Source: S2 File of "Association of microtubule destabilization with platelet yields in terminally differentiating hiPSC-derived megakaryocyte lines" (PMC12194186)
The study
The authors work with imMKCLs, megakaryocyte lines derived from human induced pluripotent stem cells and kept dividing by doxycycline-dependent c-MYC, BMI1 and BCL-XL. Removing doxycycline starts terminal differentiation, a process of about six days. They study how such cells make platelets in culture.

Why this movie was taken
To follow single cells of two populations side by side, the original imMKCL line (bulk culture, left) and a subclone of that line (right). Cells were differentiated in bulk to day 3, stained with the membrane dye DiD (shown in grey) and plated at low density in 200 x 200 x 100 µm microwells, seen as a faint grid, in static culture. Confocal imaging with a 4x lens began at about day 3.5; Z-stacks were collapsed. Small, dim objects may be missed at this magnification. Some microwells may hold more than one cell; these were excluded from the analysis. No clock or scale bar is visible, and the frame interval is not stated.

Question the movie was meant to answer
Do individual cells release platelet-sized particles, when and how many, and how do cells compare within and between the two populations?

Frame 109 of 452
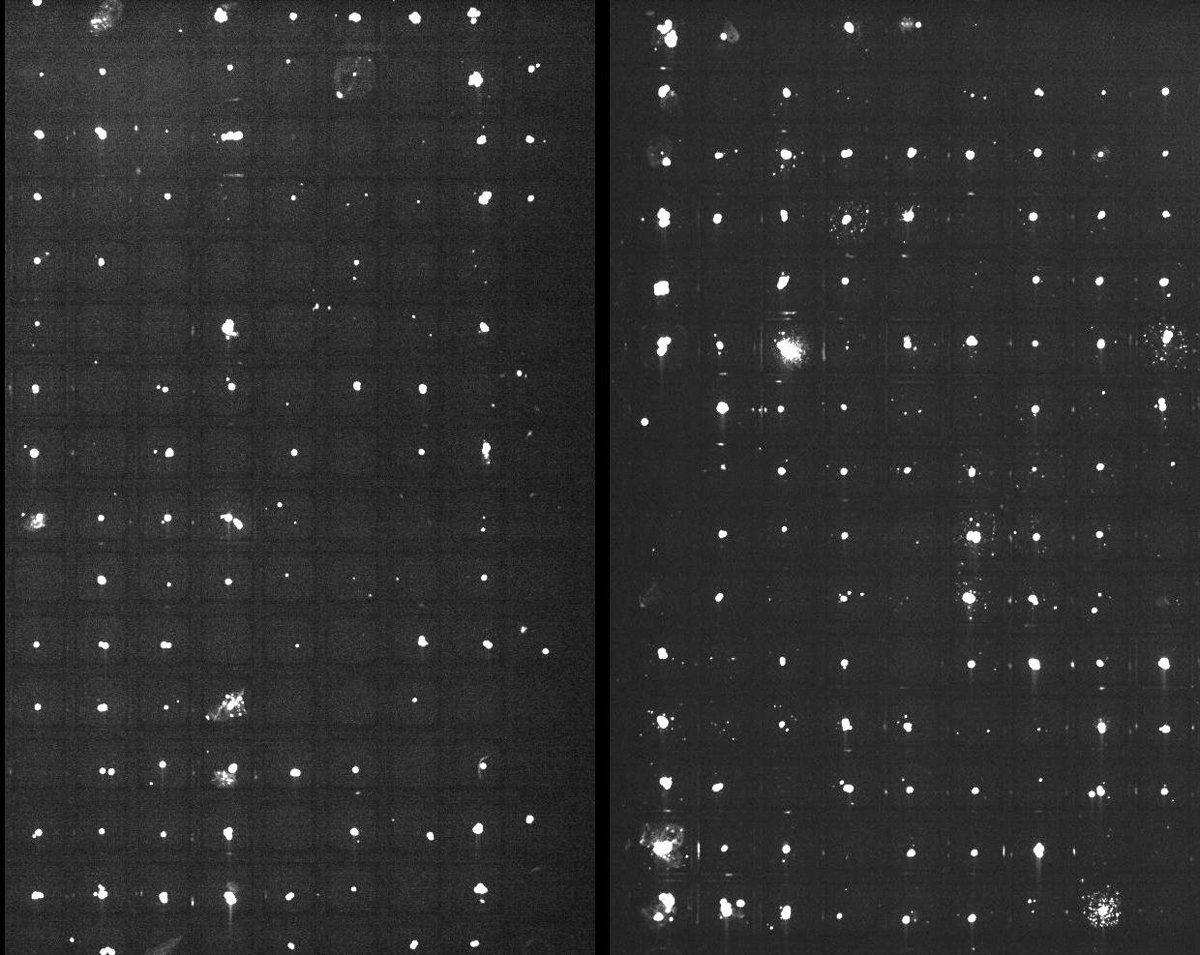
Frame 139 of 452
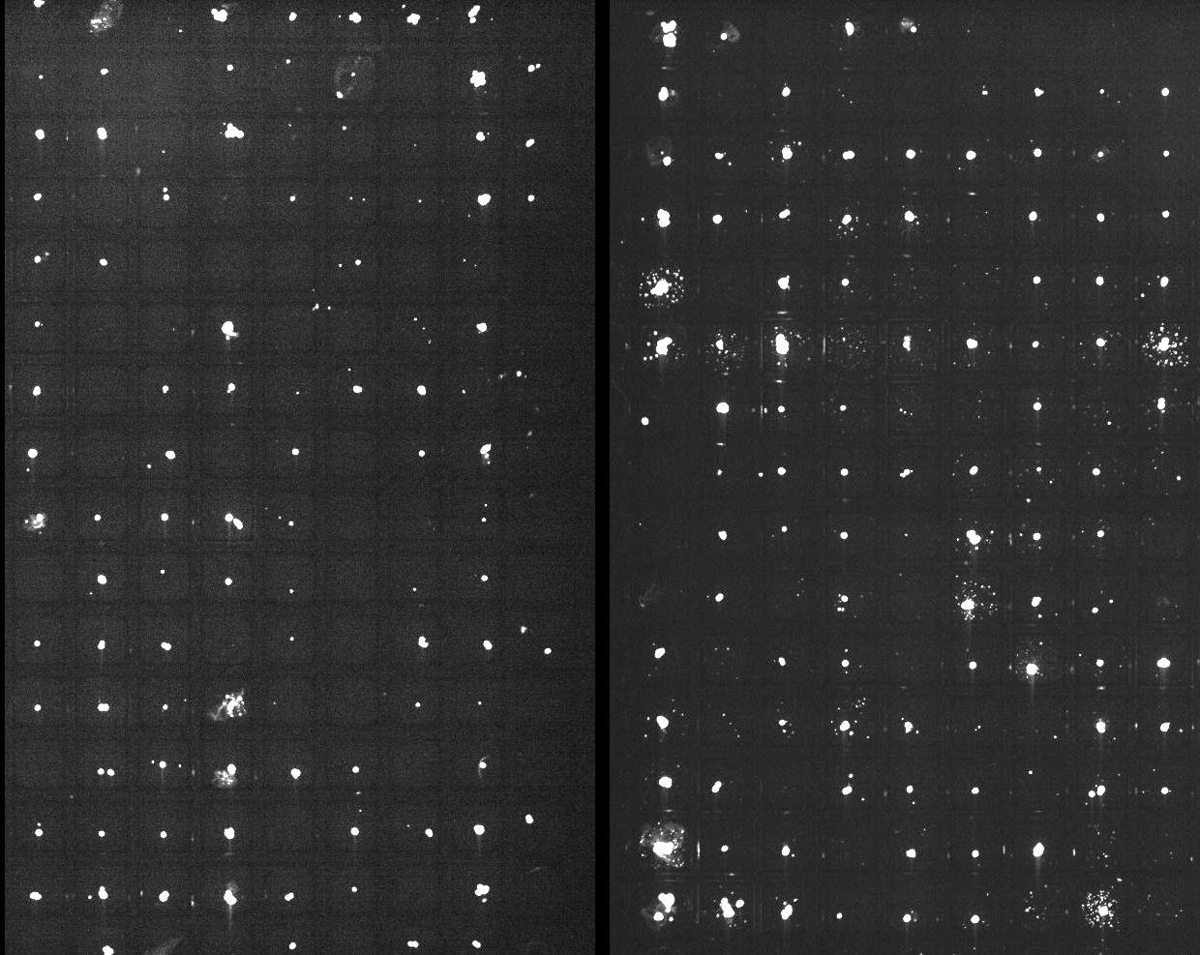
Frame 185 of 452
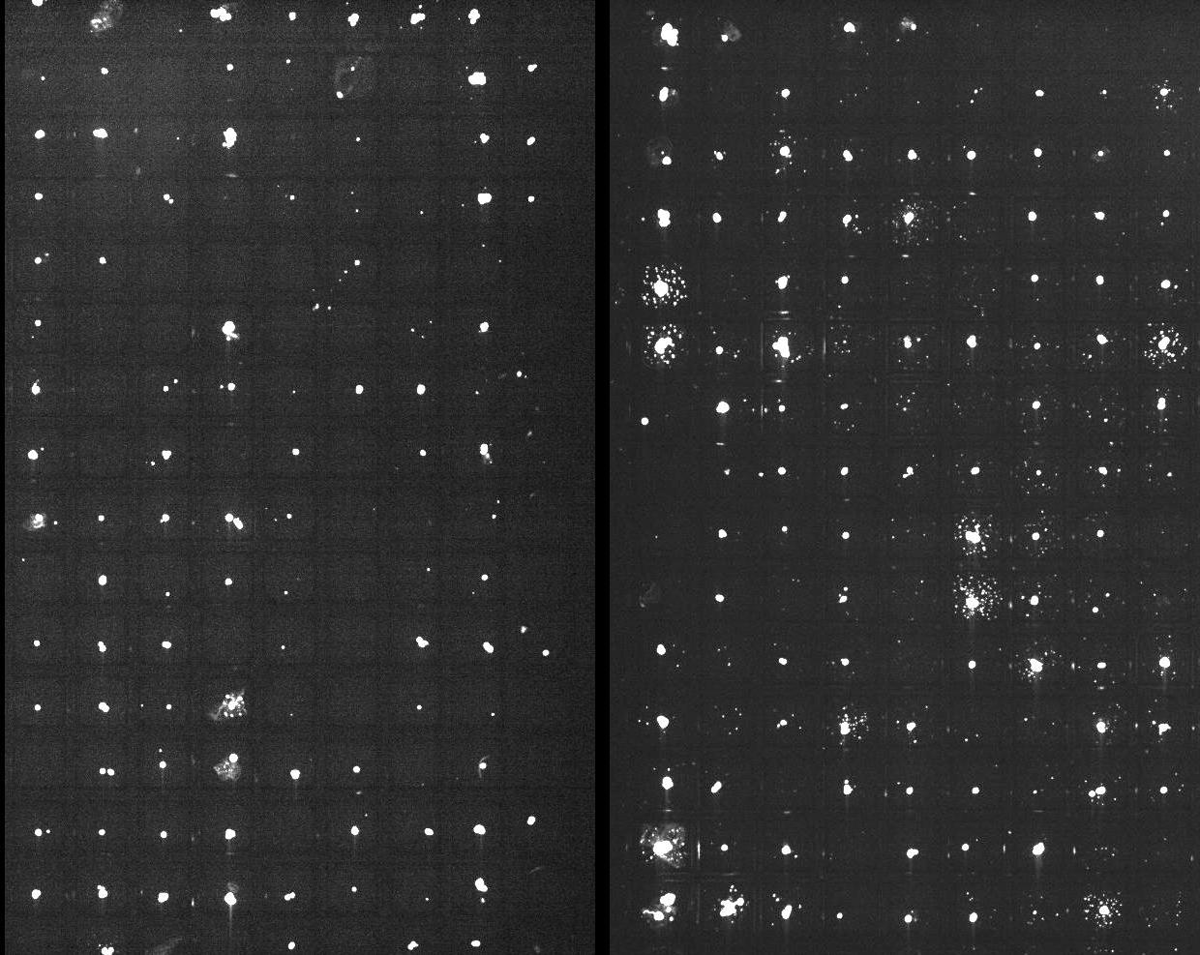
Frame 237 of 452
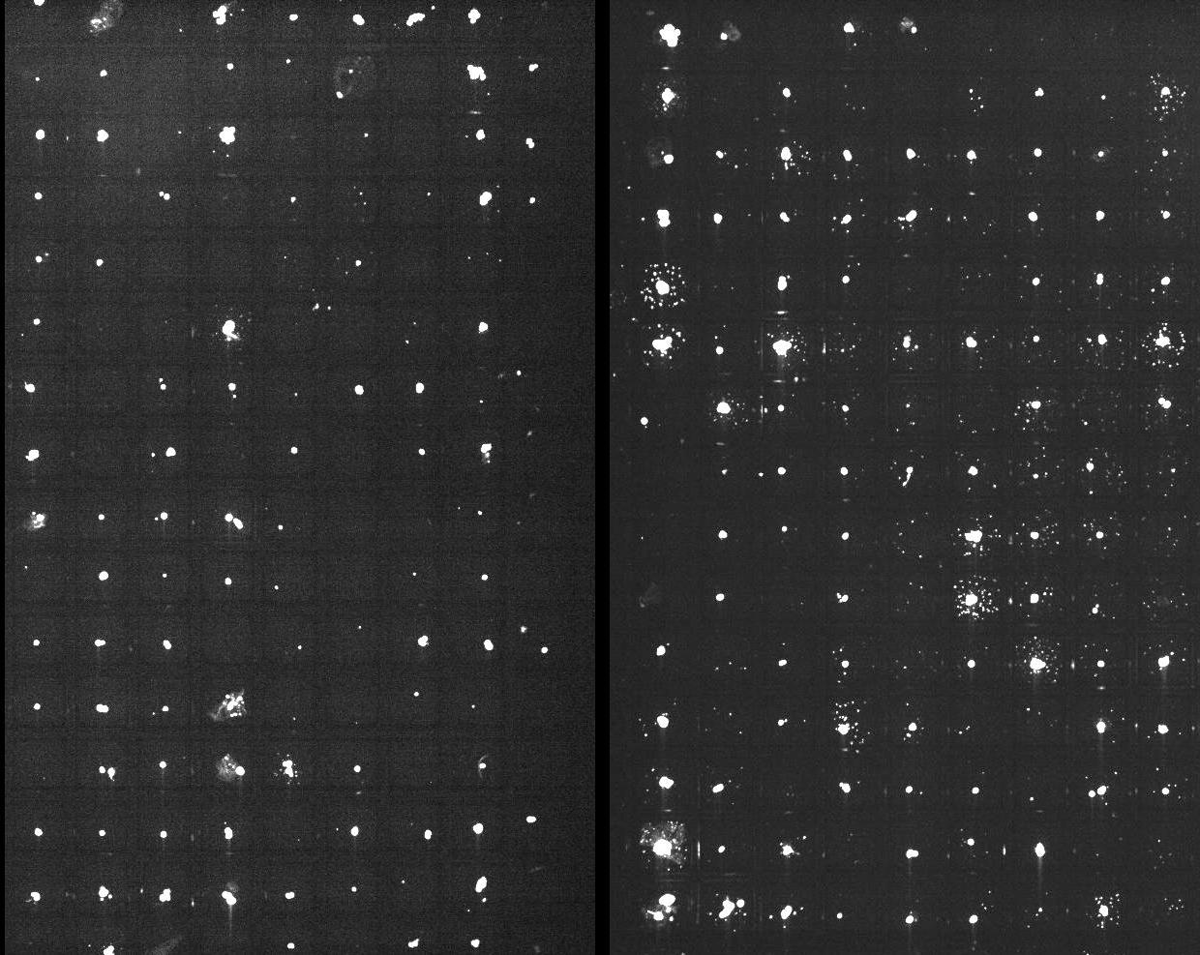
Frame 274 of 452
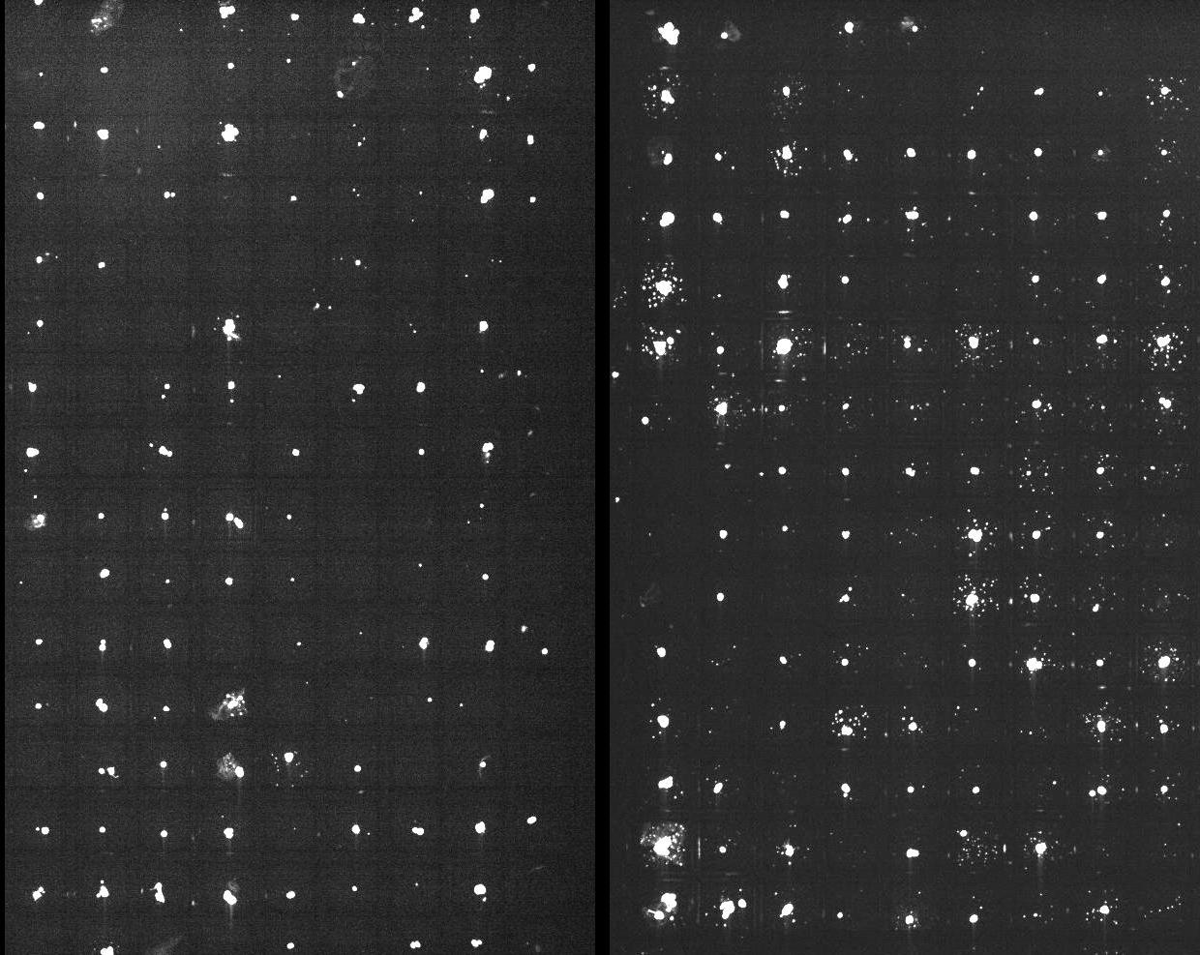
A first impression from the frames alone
Separate shedding episodes recur in the same well around a bright body that persists. Frames: in the tenth-row well the first cloud is sparse again by about 116 to 129. At 139 to 155 a denser cloud fills the well, and the single resolved body is still there. The second episode is richer than the first. Established knowledge: platelet release is usually described as the terminal act of a megakaryocyte, ending in a spent nucleus. Inference: some of these cells may spend a membrane reserve in stages, or rebuild it between episodes. A hidden second cell fits equally well, especially in the ninth-row well, which holds paired bodies.

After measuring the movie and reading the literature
Repeat platelet bursts favour wells with large bodies
Ten of 118 scored microwells of the subclone passed a test for two or more steps in released particles; eight of the ten held unusually large bodies and at least two plainly held two bodies, so several cells shedding in turn is the likeliest cause, though cell number was never measured.

What cannot be tested comes first: this movie has no nuclear or death marker, so cell number per well is inferred from shape, and staged release by one cell can be neither proved nor excluded.

Megakaryocytes are usually thought to shed platelets once, as a last act. The first reader saw wells fill with particles, thin out and fill again around a lasting body.

The recurrences are there. The tenth-row, sixth-column well jumps at frame 75, thins, then fills more densely from about 137; the ninth-row well rises near 91, 162 and 355; the bottom-row well rises from 98 and pulses at 147; the fourth-row well has one clear event at 98-99 and a marginal one at 447. Particles do drift between wells, but 0 of 36 empty wells passed the step test.

The single body is where the report fails. The lead well holds a two-lobed body with two smear tails before its first burst, and the ninth-row well shows two bodies. Ten of 118 scored wells recurred. Eight of these ten had large bodies, against three of 22 single-event wells, with a size cut chosen afterwards. Shape alone was weaker: one of nine round-body and nine of 23 other active wells recurred, p about 0.08. Large bodies could be several cells or one large, productive cell; the paper reports that larger cells release more.

The 20x showcase movie, described as one cell, also has two episodes. A lobe appears beside a round disc and filaments form on that side. The disc does not shrink then; it loses about a third of its area at frames 181-196, with the second rise. The episodes thus seem to come from different bodies or lobes, though one lobulated cell is possible.

Two wells speak against the simple account. The bottom-row well has a round body, and its signal nearly doubles in one frame at 147 with adjacent wells flat; but the first cloud had not cleared, the haze faded in about eight frames, and re-suspension, lysis or a stacked second cell remain. The ninth-row well has at least three rises from two visible bodies.

The paper plots per-cell traces and describes asynchronous release, but no passage I read discusses repeats, and its summary of this movie keeps one number per cell. Searches found no direct precedent. Inference: asynchrony between cells sharing a well is likeliest for most of the ten; a nuclear dye at plating would decide.

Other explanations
1) One cell sheds in stages (about 30% for at least one well; chiefly r15c8, also possible in r9c6). For: r15c8 body round over f1-90, adjacent wells flat, body mask swells at f146 just before the f147 jump. Against: clear in only 1 of 30 round-body wells; S1 shows that a compact body can resolve into an extra lobe just before shedding.
2) Re-suspension of existing particles, or lysis, in r15c8 at f147 (about 35% for that pulse). For: diffuse square haze filling the well, gone in about 8 frames, whereas first bursts in r4c7, r10c6 and r2c9 fade more slowly. Against: mask swelled one frame earlier; no change next door. Untested: no death or flow marker.
3) Spill from neighbours: real but small. Well r6c4, with no body, rises about 10 frames after r6c3 bursts and empty wells reach up to 23 counts, yet 0 of 36 pass the step test. It may add to weak late rises.
4) Focus, bleaching or display artefact: rejected for the main events, which are local to a well.
5) Membrane rebuilt between episodes: untested. Body growth in S1 is area in a near-saturated channel.

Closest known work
PMC12194186 (source, opened): same data; asynchronous release, per-cell traces. Left over: recurrence within wells and its link to body size. PMC10572188 (opened, passages) is the nearest other paper opened: fetal mouse megakaryocytes in vivo release platelets mainly by budding, less by proplatelets; same in filming release from megakaryocytes, different in vivo and with no separated bursts per cell in the passages read. PMC11186502 (opened by keyword, no match): centrosome clustering before proplatelet formation. PMC6211653 (abstract opening only): large protrusions in marrow. PMC7843594 (abstract opening only): megakaryocyte necroptosis with swelling, relevant to lysis. Six searches found no paper on separated bursts from one isolated megakaryocyte; open-access titles and abstracts only, so absence is weak.

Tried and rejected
A check gave no output and a check failed for lack of its file; replaced by a check. A step test without a count criterion fired repeatedly on very small bodies whose mask flickered; a check required a count step and at least 25 px. The a check limits were set after seeing the a check output, low enough to keep r4c4's weak second event. Dye conservation between body and particles was not used (near saturation). In round-body well r2c9 a trickle precedes one burst at f204; counted as one episode. Could not be run: nuclear count, death marker, higher magnification of these wells.

